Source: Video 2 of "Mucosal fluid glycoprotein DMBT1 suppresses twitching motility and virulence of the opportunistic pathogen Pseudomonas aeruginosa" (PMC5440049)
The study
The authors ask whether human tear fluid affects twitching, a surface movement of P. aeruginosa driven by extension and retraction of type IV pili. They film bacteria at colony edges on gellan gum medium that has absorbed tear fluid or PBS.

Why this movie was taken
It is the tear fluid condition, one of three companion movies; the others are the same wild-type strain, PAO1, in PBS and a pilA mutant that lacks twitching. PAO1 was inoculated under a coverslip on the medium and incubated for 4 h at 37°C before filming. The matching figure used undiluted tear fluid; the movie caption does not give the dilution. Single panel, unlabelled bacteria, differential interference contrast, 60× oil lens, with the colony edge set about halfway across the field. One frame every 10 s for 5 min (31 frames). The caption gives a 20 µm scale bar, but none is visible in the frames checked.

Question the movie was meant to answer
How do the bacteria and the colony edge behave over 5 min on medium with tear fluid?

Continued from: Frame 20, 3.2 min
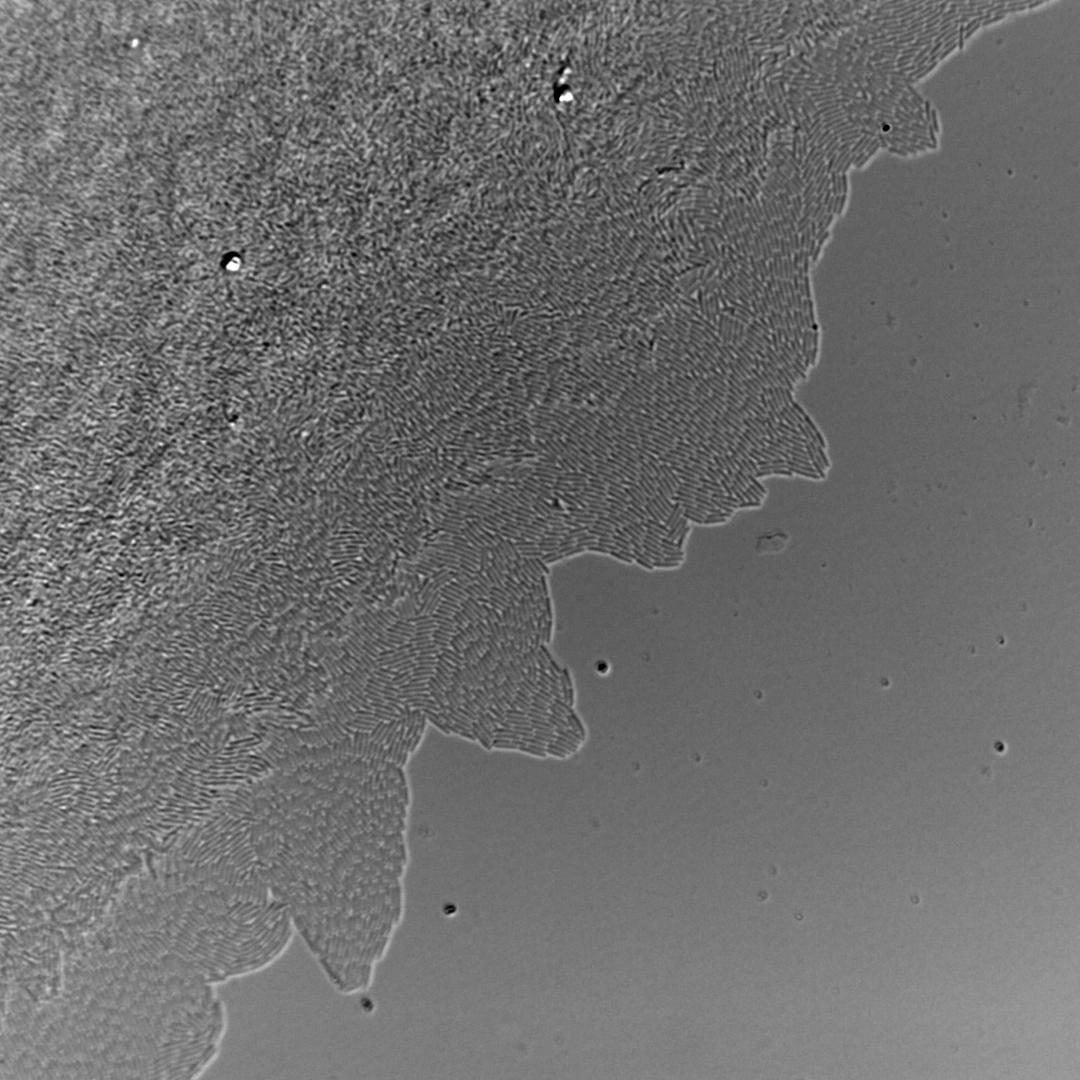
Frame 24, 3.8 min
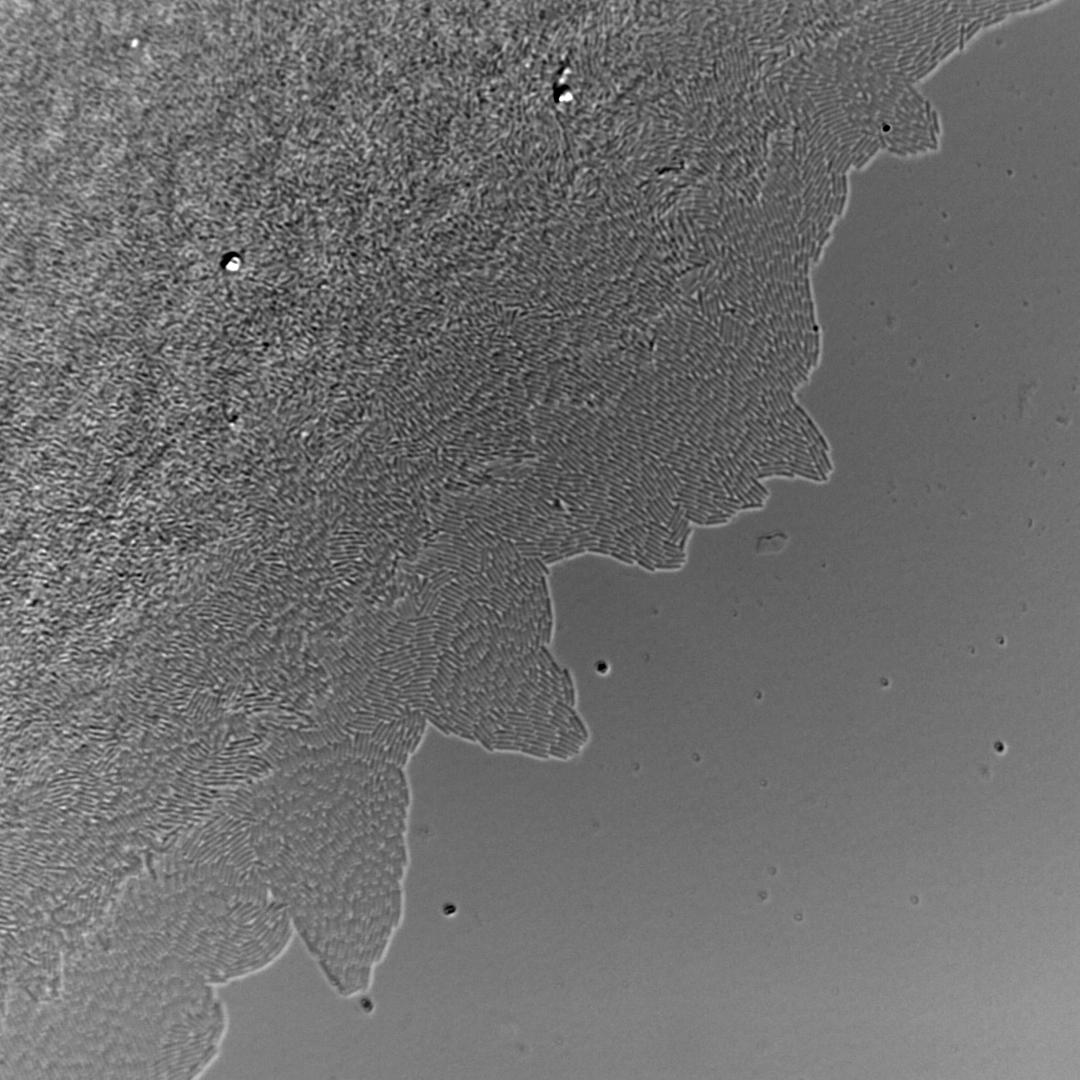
The colony keeps edging outward as a connected sheet, and the exposed raft tips gain between a sixth and a quarter of a cell length over these 40 s relative to specks on the medium. The notch beside the parallel packet travels with its lobe, while others lag, so the lobes move and lengthen unevenly. Summed over the movie, the tips have gained about one cell length, an average near 0.01 µm/s if the PBS companion's scale applies. A raft in that companion advances roughly six times faster. Track-averaged speeds as low as 0.005-0.013 µm/s have been reported for single twitching cells on glass and polymers [PMC8291582], so slowness alone does not exclude pili.

The stronger evidence is coordination: the gains are outward, with no reversal or neighbour exchange, and the parallel packet remains intact. That still fits elongation of packed rods, with slow collective pulling not excluded. The lowest pointed tip is closing on the particle just ahead, which stays in place: the bacteria approach it, with no sign of retracting pili reeling it in.

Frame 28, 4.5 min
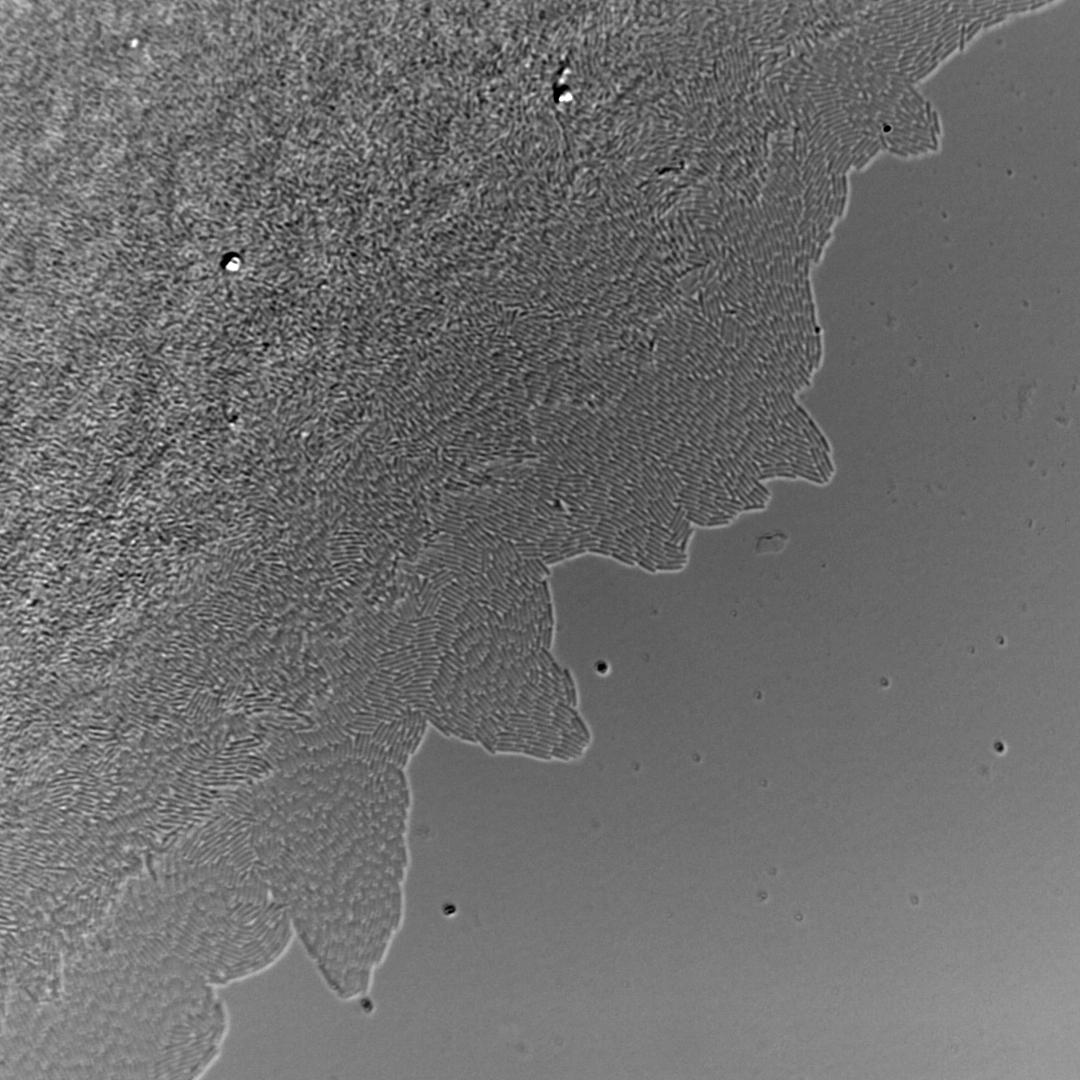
The bacteria continue their slow outward creep as one packed sheet, without any shift into twitching. The exposed raft tips gain nearly a fifth of a cell length relative to specks on the medium, and the notch beside the parallel packet moves almost as far. The particle on the margin is carried along by more than a tenth of a cell length. The lowest tip is now almost touching the particle ahead, which has not moved, so there is still no sign of pili pulling on it. The packet of parallel rods persists, with no visible neighbour exchange or escape.

This near-constant pace favours elongation of packed rods over pilus-driven movement. The *pilA* companion, which lacks twitching, creeps outward as the same kind of packed sheet at a similar pace, so pilus pulling is not needed. The PBS companion instead shows a moving lattice of rods and rafts, so tear fluid is probably blocking effective twitching. In later work the tear glycoprotein DMBT1 bound pili and inhibited twitching, but pilus binding alone was not sufficient [PMC6739395]. This movie cannot show whether pili are absent, inactive or simply failing to grip.

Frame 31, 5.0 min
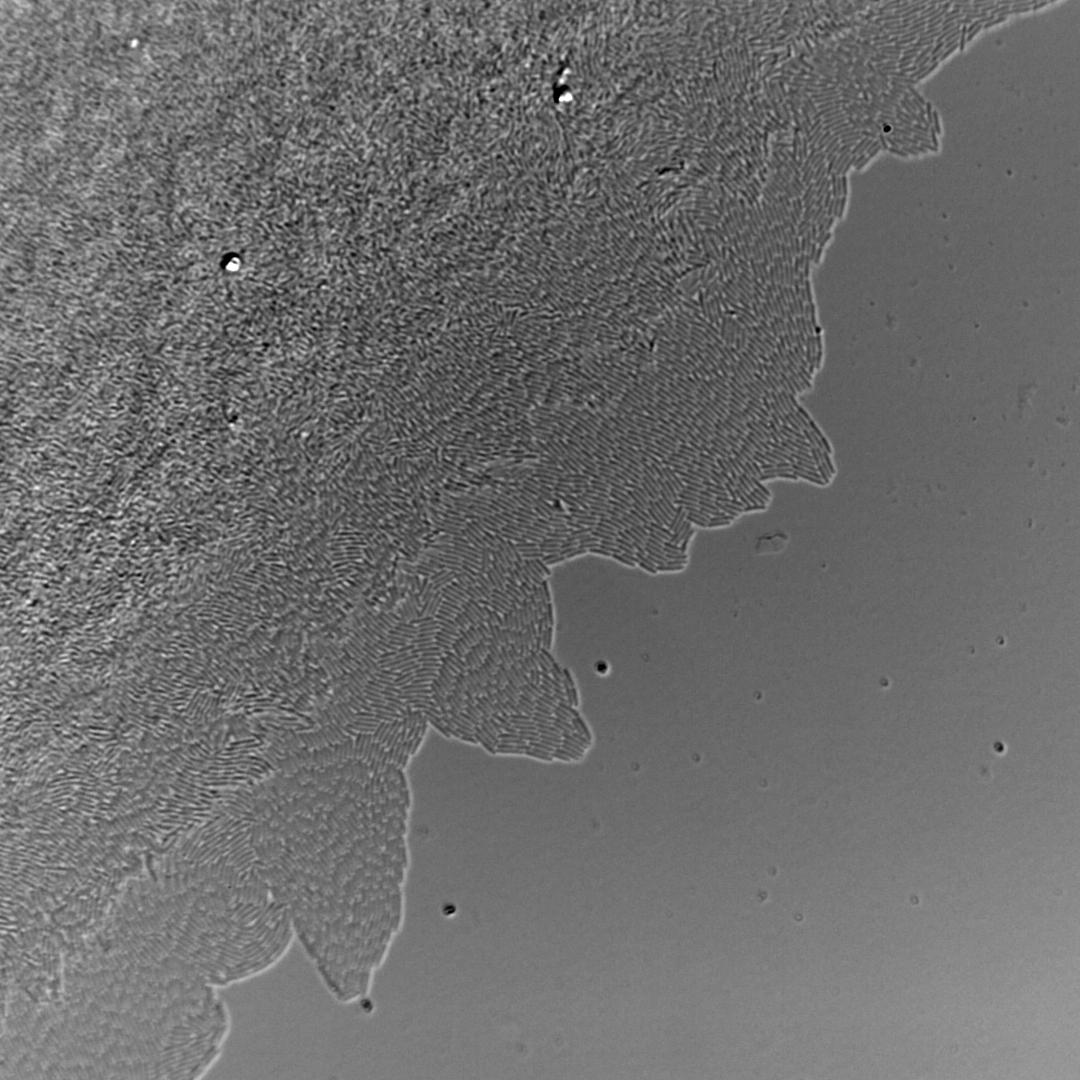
The colony ends the movie as it began, a cohesive sheet creeping outward without visible twitching. In these last 30 s the clearest raft tips gain a tenth to a seventh of a cell length relative to specks on the medium, with the notch beside the parallel packet keeping pace. The lowest tip now abuts the particle ahead, which has still not shifted. The parallel packet is intact, and no rod changes neighbours or leaves.

Over 5 min the tips have advanced slightly more than one cell length, while much of the margin gained less than half. Behind the tips the movement fades to nothing over about 20 cell lengths. The marginal lobes expanded in area by 5-7%, almost entirely along the rods' long axes, which matches growth with a doubling time of roughly an hour. The living colony therefore probably expands by growth while effective twitching is suppressed, though slow collective pulling is not excluded. The movie cannot show whether twitching built these lobes earlier in the 4 h incubation, and only the PBS companion can tie the quiet edge to tear fluid.

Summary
*P. aeruginosa* twitches by attaching type IV pili and retracting them; packed rods can also push a margin outward as they elongate. On medium with tear fluid, the bacteria formed a continuous sheet with a lobed front (0.0 min), and no twitching raft left it over 5 min. The margin crept outward at a nearly constant pace, clearly measurable by 0.5 min. By 5.0 min the exposed tips had gained slightly more than one cell length relative to fixed particles, about 3 µm if the PBS companion's scale applies; the median margin gained about 0.4 cell length.

Behind the tips the movement faded to nothing over about 20 cell lengths, and cells in this band kept their neighbours. The marginal lobes expanded by 5-7% in area, almost all of it along the rods' long axes. Growth with a doubling time of roughly an hour is the simplest explanation. Slow collective pilus pulling is not excluded by this movie alone.

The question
The margin answer is clear: bacteria with tear fluid stay cohesive, and the edge creeps outward slowly without visible individual twitching or raft escape. The 0.0, 2.5 and 5.0 min frames show the same lobes, progressively extended, and the parallel packet of rods persists. The deep interior shows no streaming: its rod texture stays in place and recognisable for 5 min. Overlapping cells cannot be followed singly, and frames 10 s apart could miss brief back-and-forth movements.

The companions settle much of the rest. With PBS, the same strain forms an open lattice whose rods rearrange within 10 s and whose rafts advance, one of them about six times faster than these tips. The *pilA* mutant forms a packed sheet that creeps at much the same pace as this one. The tear fluid colony therefore behaves like non-twitching bacteria that still grow. With one field per condition, and growth under the mutant's own conditions, this is strong but not quantitative support. None of the movies shows why pili are ineffective; later work implicates the glycoprotein DMBT1, whose pilus binding alone is not sufficient [PMC6739395].

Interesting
The sheet stretches along its rods. Near the margin the sheet lengthened by about 5% along the rods and hardly at all across them (0.2-4.8 min). That is what elongating rods should do, although rods here mostly point the way the sheet moves. In *pilA*, where many rods lie across the direction of movement, the stretch is less tied to rod axis, so outward spreading also shapes it. Moderately sure. Test by measuring single-cell lengths, with and without growth arrest.

Packing gaps may fill. Small triangular gaps behind the marginal particle, clear at 0.5 min, are smaller or gone by 2.5 min, although another gap persists. Growing rods may fill misalignments where differently oriented patches meet; a raft pulled forward by its tip would be expected to open gaps instead. Moderate confidence; focus or cell tilt could contribute. Test with membrane-labelled confocal imaging.

Uneven advance. Tips move most, yet the notch beside the parallel packet travels almost as far. The deep notch beside the lowest lobe closes from its apex as neighbouring lobes meet, although the cells just behind it barely move. Lobe shape may therefore reflect rod orientation and crowding more than pinning; the lobes may also be relics of earlier twitching. Sure of the pattern, unsure of the cause. Test by filming from inoculation, including *pilA*, and mapping cell orientation and adhesion.

